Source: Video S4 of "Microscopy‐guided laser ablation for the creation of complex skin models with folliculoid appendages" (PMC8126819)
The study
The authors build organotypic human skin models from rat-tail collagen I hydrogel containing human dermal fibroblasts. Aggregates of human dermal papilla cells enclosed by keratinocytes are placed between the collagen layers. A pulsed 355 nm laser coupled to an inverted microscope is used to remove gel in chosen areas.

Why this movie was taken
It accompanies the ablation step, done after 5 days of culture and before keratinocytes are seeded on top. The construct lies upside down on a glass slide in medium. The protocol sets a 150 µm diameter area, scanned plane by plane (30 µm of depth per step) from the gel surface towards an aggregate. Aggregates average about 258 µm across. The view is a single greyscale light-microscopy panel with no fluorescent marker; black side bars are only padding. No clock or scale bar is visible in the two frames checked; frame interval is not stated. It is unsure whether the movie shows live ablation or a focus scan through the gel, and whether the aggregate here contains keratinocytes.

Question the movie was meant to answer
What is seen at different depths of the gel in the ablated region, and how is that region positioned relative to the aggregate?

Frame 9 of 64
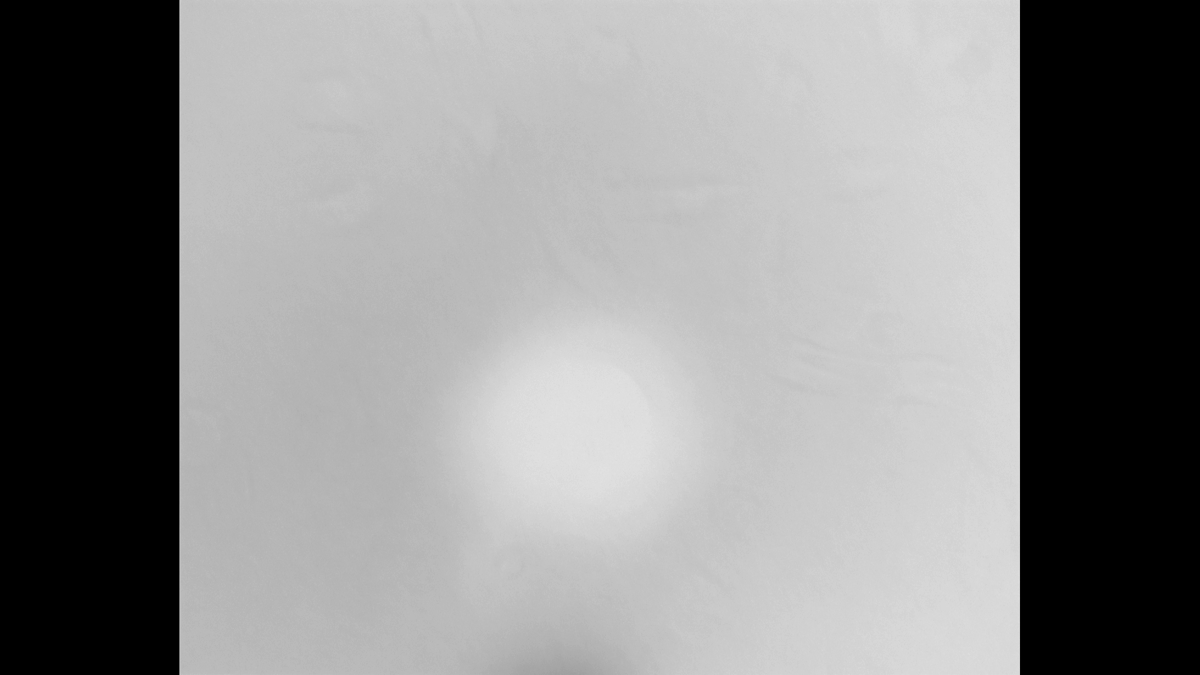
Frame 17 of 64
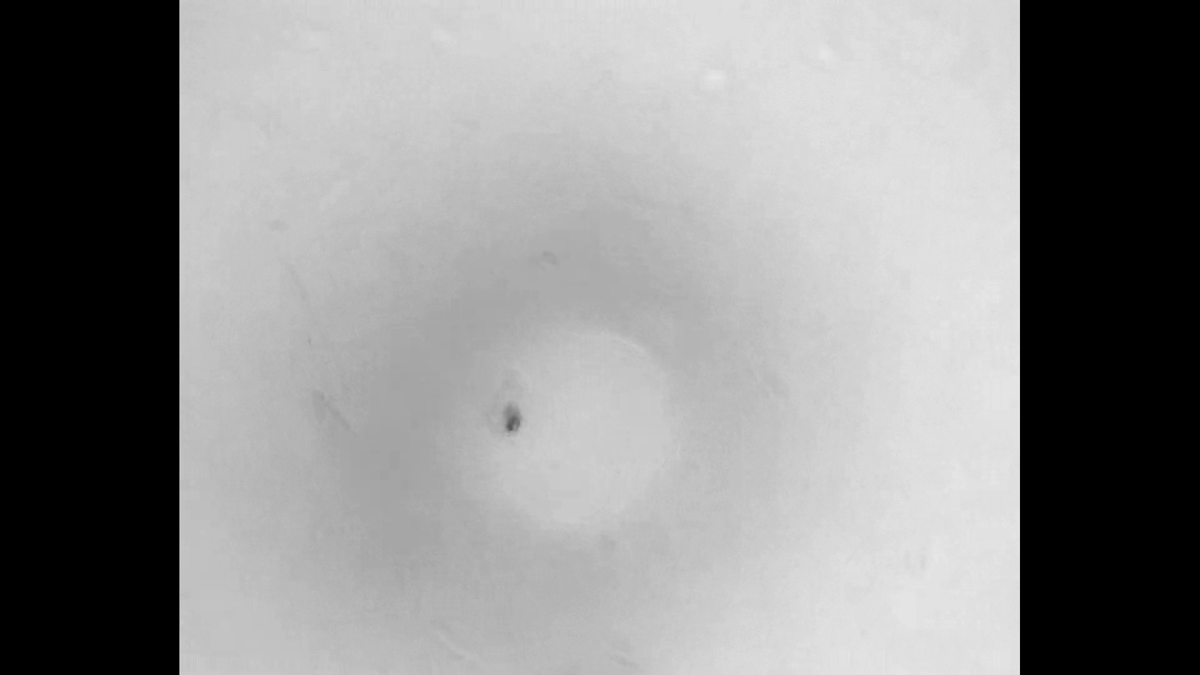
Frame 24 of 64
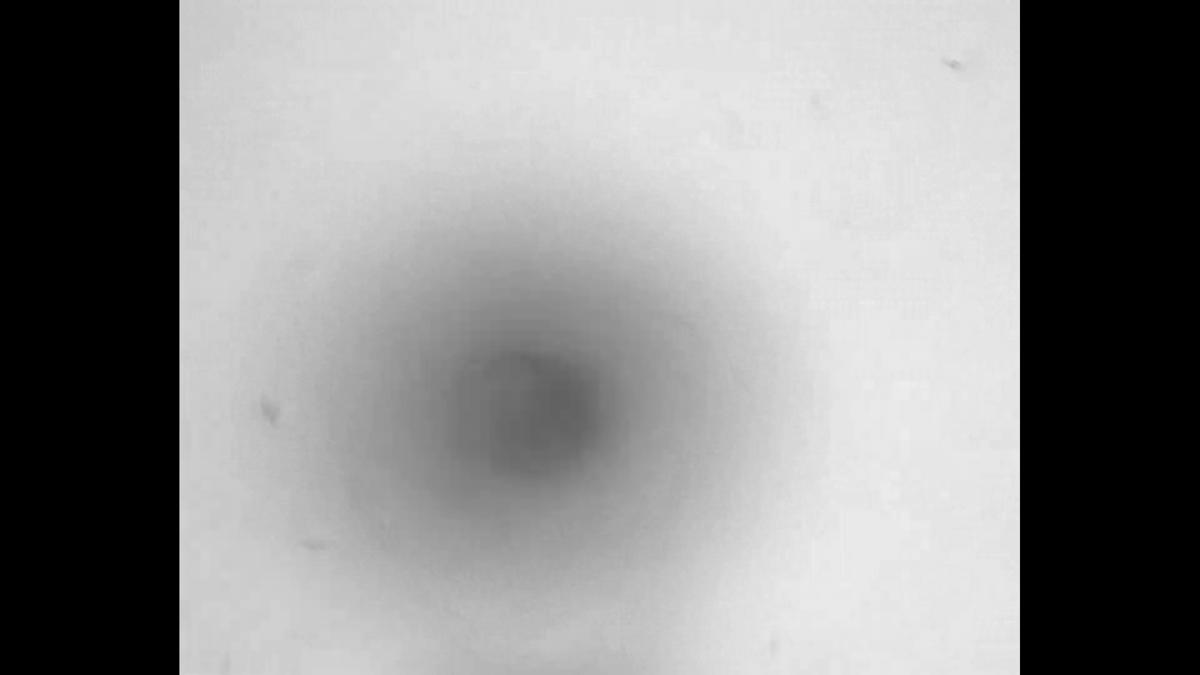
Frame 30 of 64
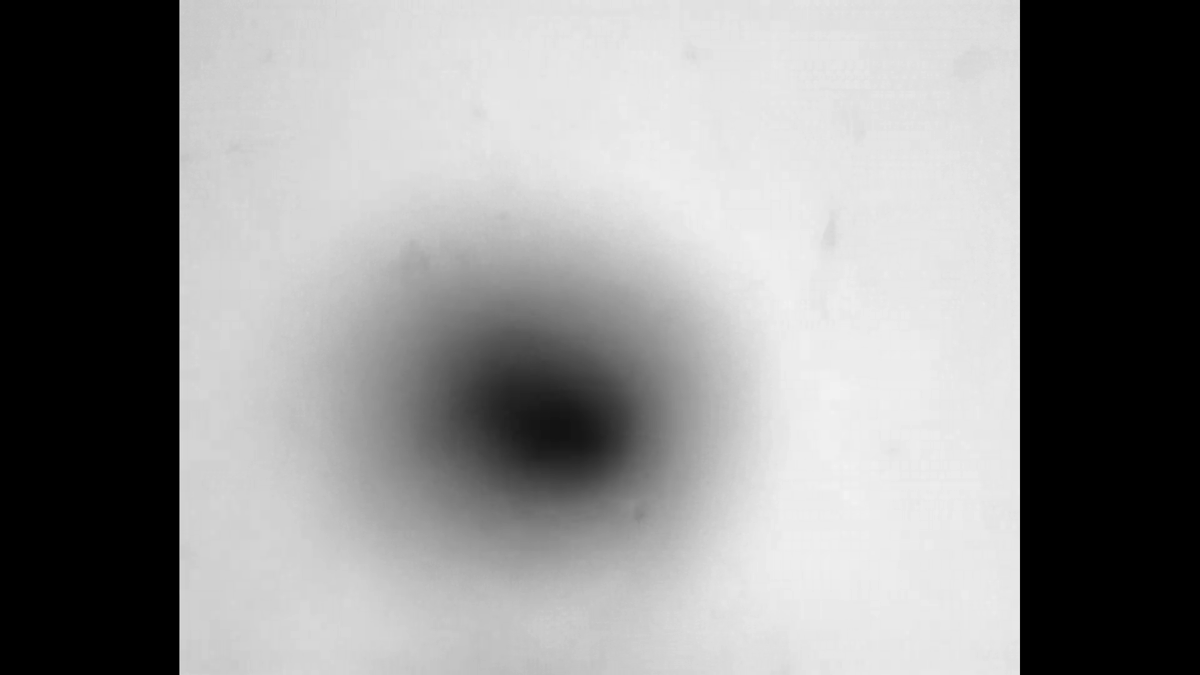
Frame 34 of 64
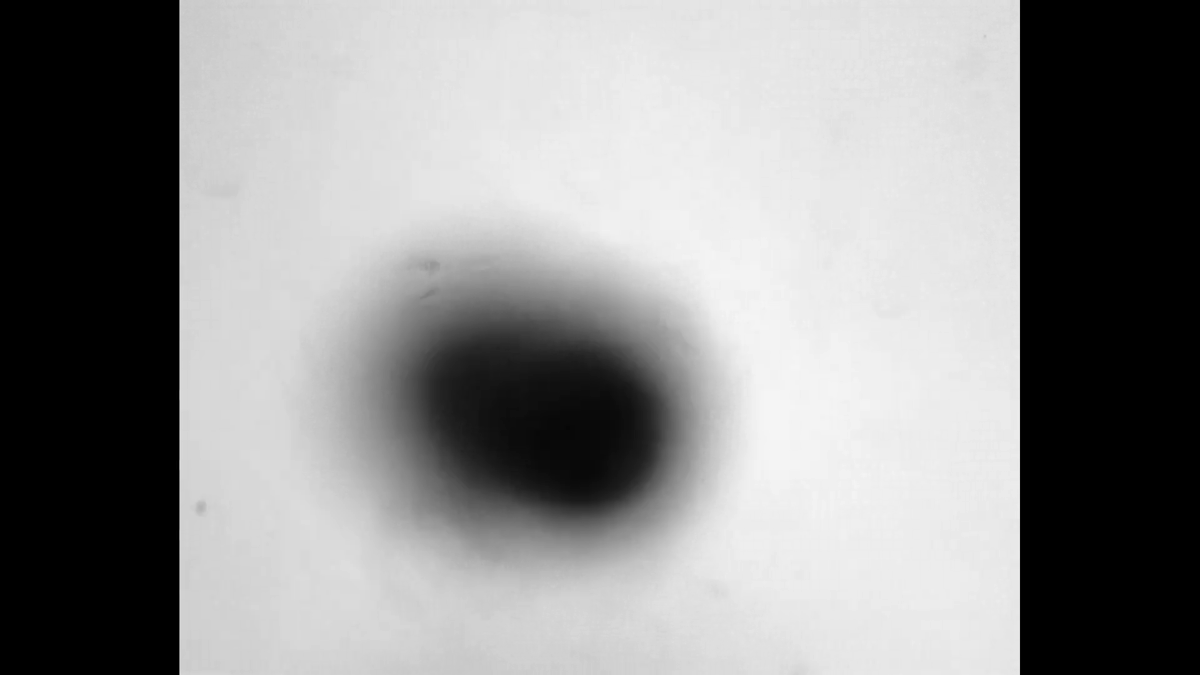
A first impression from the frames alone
A stack of small features lines up over the aggregate's centre rather than the channel's axis. Four structures appear one after another with depth: a faint round outline (13), a compact dark body (15-17), a small ring (19-22) and a wider disc (24). Judged by eye, all four lie over nearly the same point, close to the centre of the aggregate's outline at 44-46. All are offset from the opening's centre by roughly a quarter of the opening's width. My notes placed them relative to the channel wall and did not identify this shared axis. A channel floor should follow the channel, so the offset weakens that reading of the disc. Possible explanations are a cellular stalk or cap rising from the aggregate toward the cut, a placement or settling track left in the collagen when the aggregate was embedded, or a narrow laser pit aimed at the aggregate's centre. The dull alternative is optical: an opaque body lit by a cone of light casts a narrowing shadow whose tip lies on its own axis. That could explain the widening disc, but less easily the sharp texture at 15-22. If the column is real, the route between the channel and the aggregate would be off-axis and much narrower than the opening.

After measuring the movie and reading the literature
Specks and shadow, not a hidden column
In the one laser-cut hole filmed above a buried cell clump, four small features lie loosely over the clump's centre, but they are best read as a small bit of material at the hole's edge followed by the clump's own shadow, rather than a column leading down to the clump.

The movie is a focus run from the gel surface, down a laser-cut channel, to one opaque aggregate of papilla cells and keratinocytes. Several planes are repeated. Tests that would settle identity (stain, confocal reflection, changed condenser, a second aggregate) cannot be run here.

The reader's alignment is partly right. The channel axis is near (581, 430), the aggregate centre at (530, 415), 53 px apart. Four of four features (pale disc, dark body, ring, wider disc) lie 8-21 px from the aggregate centre and 61-73 px from the channel axis. But they cluster about 16 px to its left, and the later dark core drifts across to 16 px right. This is loose alignment, and the size of the drift depends on the grey level chosen.

One feature of the four, the dark body at frames 15-18, is clearly a focused object or image: edges of 8-9 px, up to 104 grey levels deep, against edges of 30 and 52 px for the later discs. Blurring the aggregate outline to fit each frame puts the tip of its full shadow near frames 26-30, so a plain shadow should be smooth at 15-18. From about frame 23 the shadow explains the rest. I tested one misfit, a dark excess on the right: the aggregate's right edge comes into focus before its left (33 against 60 px edge width at frame 40; reversed by frame 52), so that lobe lies nearer the channel. Video S1, with a laser bubble and no visible aggregate, shows the same growing blurred core, and a sharp dot that reverses contrast with focus, well off the bubble's centre.

I therefore favour leftover gel or a small void at the channel margin plus the aggregate's shadow (about 65%). Against it: the pale disc at frame 13 is only 2-3 grey levels above control spots, so a full contrast reversal is not shown in this movie, and the features also lie near the shadow axis. An all-optical cause keeps about 18%. What the object is made of is untested. A cell stalk, placement track or aimed pit remains possible but unlikely.

The paper states that ablated material and bubbles remain in channels. Its Fig. 2g overlap shows the small ring, without comment, and the opening displaced from the aggregate, although the Methods aimed at its centre and the text calls the channels aligned. Papers opened on laser channels in collagen report bubbles, not this arrangement. Overall this is an ordinary finding from one sample.

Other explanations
A. All optical (about 18%, raised after the recheck). For: the core at 24-30 behaves so; S1 repeats it; halo centres lie near the features. Against: 8-9 px edges and 60-100 levels of depth at 15-18. A curved gel surface acting as a lens could give a sharp image; the dark body's long axis (-6 to 10 degrees, but -32 at frame 18 at the high threshold) differs from the aggregate's 71 degrees, which argues against a plain reduced image only.
B. Cellular stalk or cap (about 5%). For: 4 of 4 features are on the aggregate side; discs widen towards it. Against: no connecting cells seen; widening also fits the shadow; Fig. 2e and text show DP-KC aggregates staying compact. Not excluded without a stain.
C. Placement or settling track (about 3%). For: aggregate set on a first layer and covered by a second. Against: the second layer was poured over it, so no track is expected on that side; none is seen.
D. Narrow laser pit aimed at the aggregate centre (about 5%). For: Methods fix the end point on the aggregate centre. Against: the 150 um scan should share that aim, yet the opening is 53 px off.
Unassigned: about 4%.

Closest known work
Nearest: PMC8126819 (source, opened). Same: ablated material left in channels, bubbles, and the ring visible but unremarked in Fig. 2g iii. New here: only the measured centres and the separation of a sharp body from the aggregate's shadow, in one channel. PMC9224315 (opened, passages): laser bubbles of 19-54 um mean diameter in a collagen core, vanishing in seconds at depth, over 30 min when shallow; same: bubbles trapped in collagen; differs: femtosecond laser, no aggregate, no off-axis remnant. PMC12630036 (opened, passages): cavitation bubbles probably make channels wider or uneven; no aggregate or debris position. Not opened, from search lists: PMC12729662, PMC4231943, PMC5871765. No paper found on a column between channel and aggregate; searches cover titles and abstracts only.

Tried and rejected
Annular illumination: worse fit than a full disc in 8 of 8 frames tested (e.g. frame 15 rms 3.84-4.06 against 3.31). Fitted halo centre as a fine test of axis: 12 px grid, too coarse, and it does not separate feature cluster, shadow axis and aggregate centre. Illumination tilt: half-level centroid (532,414) at frame 30 to (520,423) at frame 60, about 15 px, the same size as the offsets at issue. Chance: one random point in the channel lies within 20 px of the aggregate centre with probability 0.04; the features are not independent, so values cannot be multiplied. 'Jump' of the shadow core: withdrawn, it is a level-dependent drift. Contrast reversal of the S4 object: withdrawn as shown. Measurement failures: opening threshold at frames 15-17; first S1 dot window put the dot on its border, redone; in a check the downward sector reached the image border and is ignored, and from frame 37 the S1 dot search found only core edges.

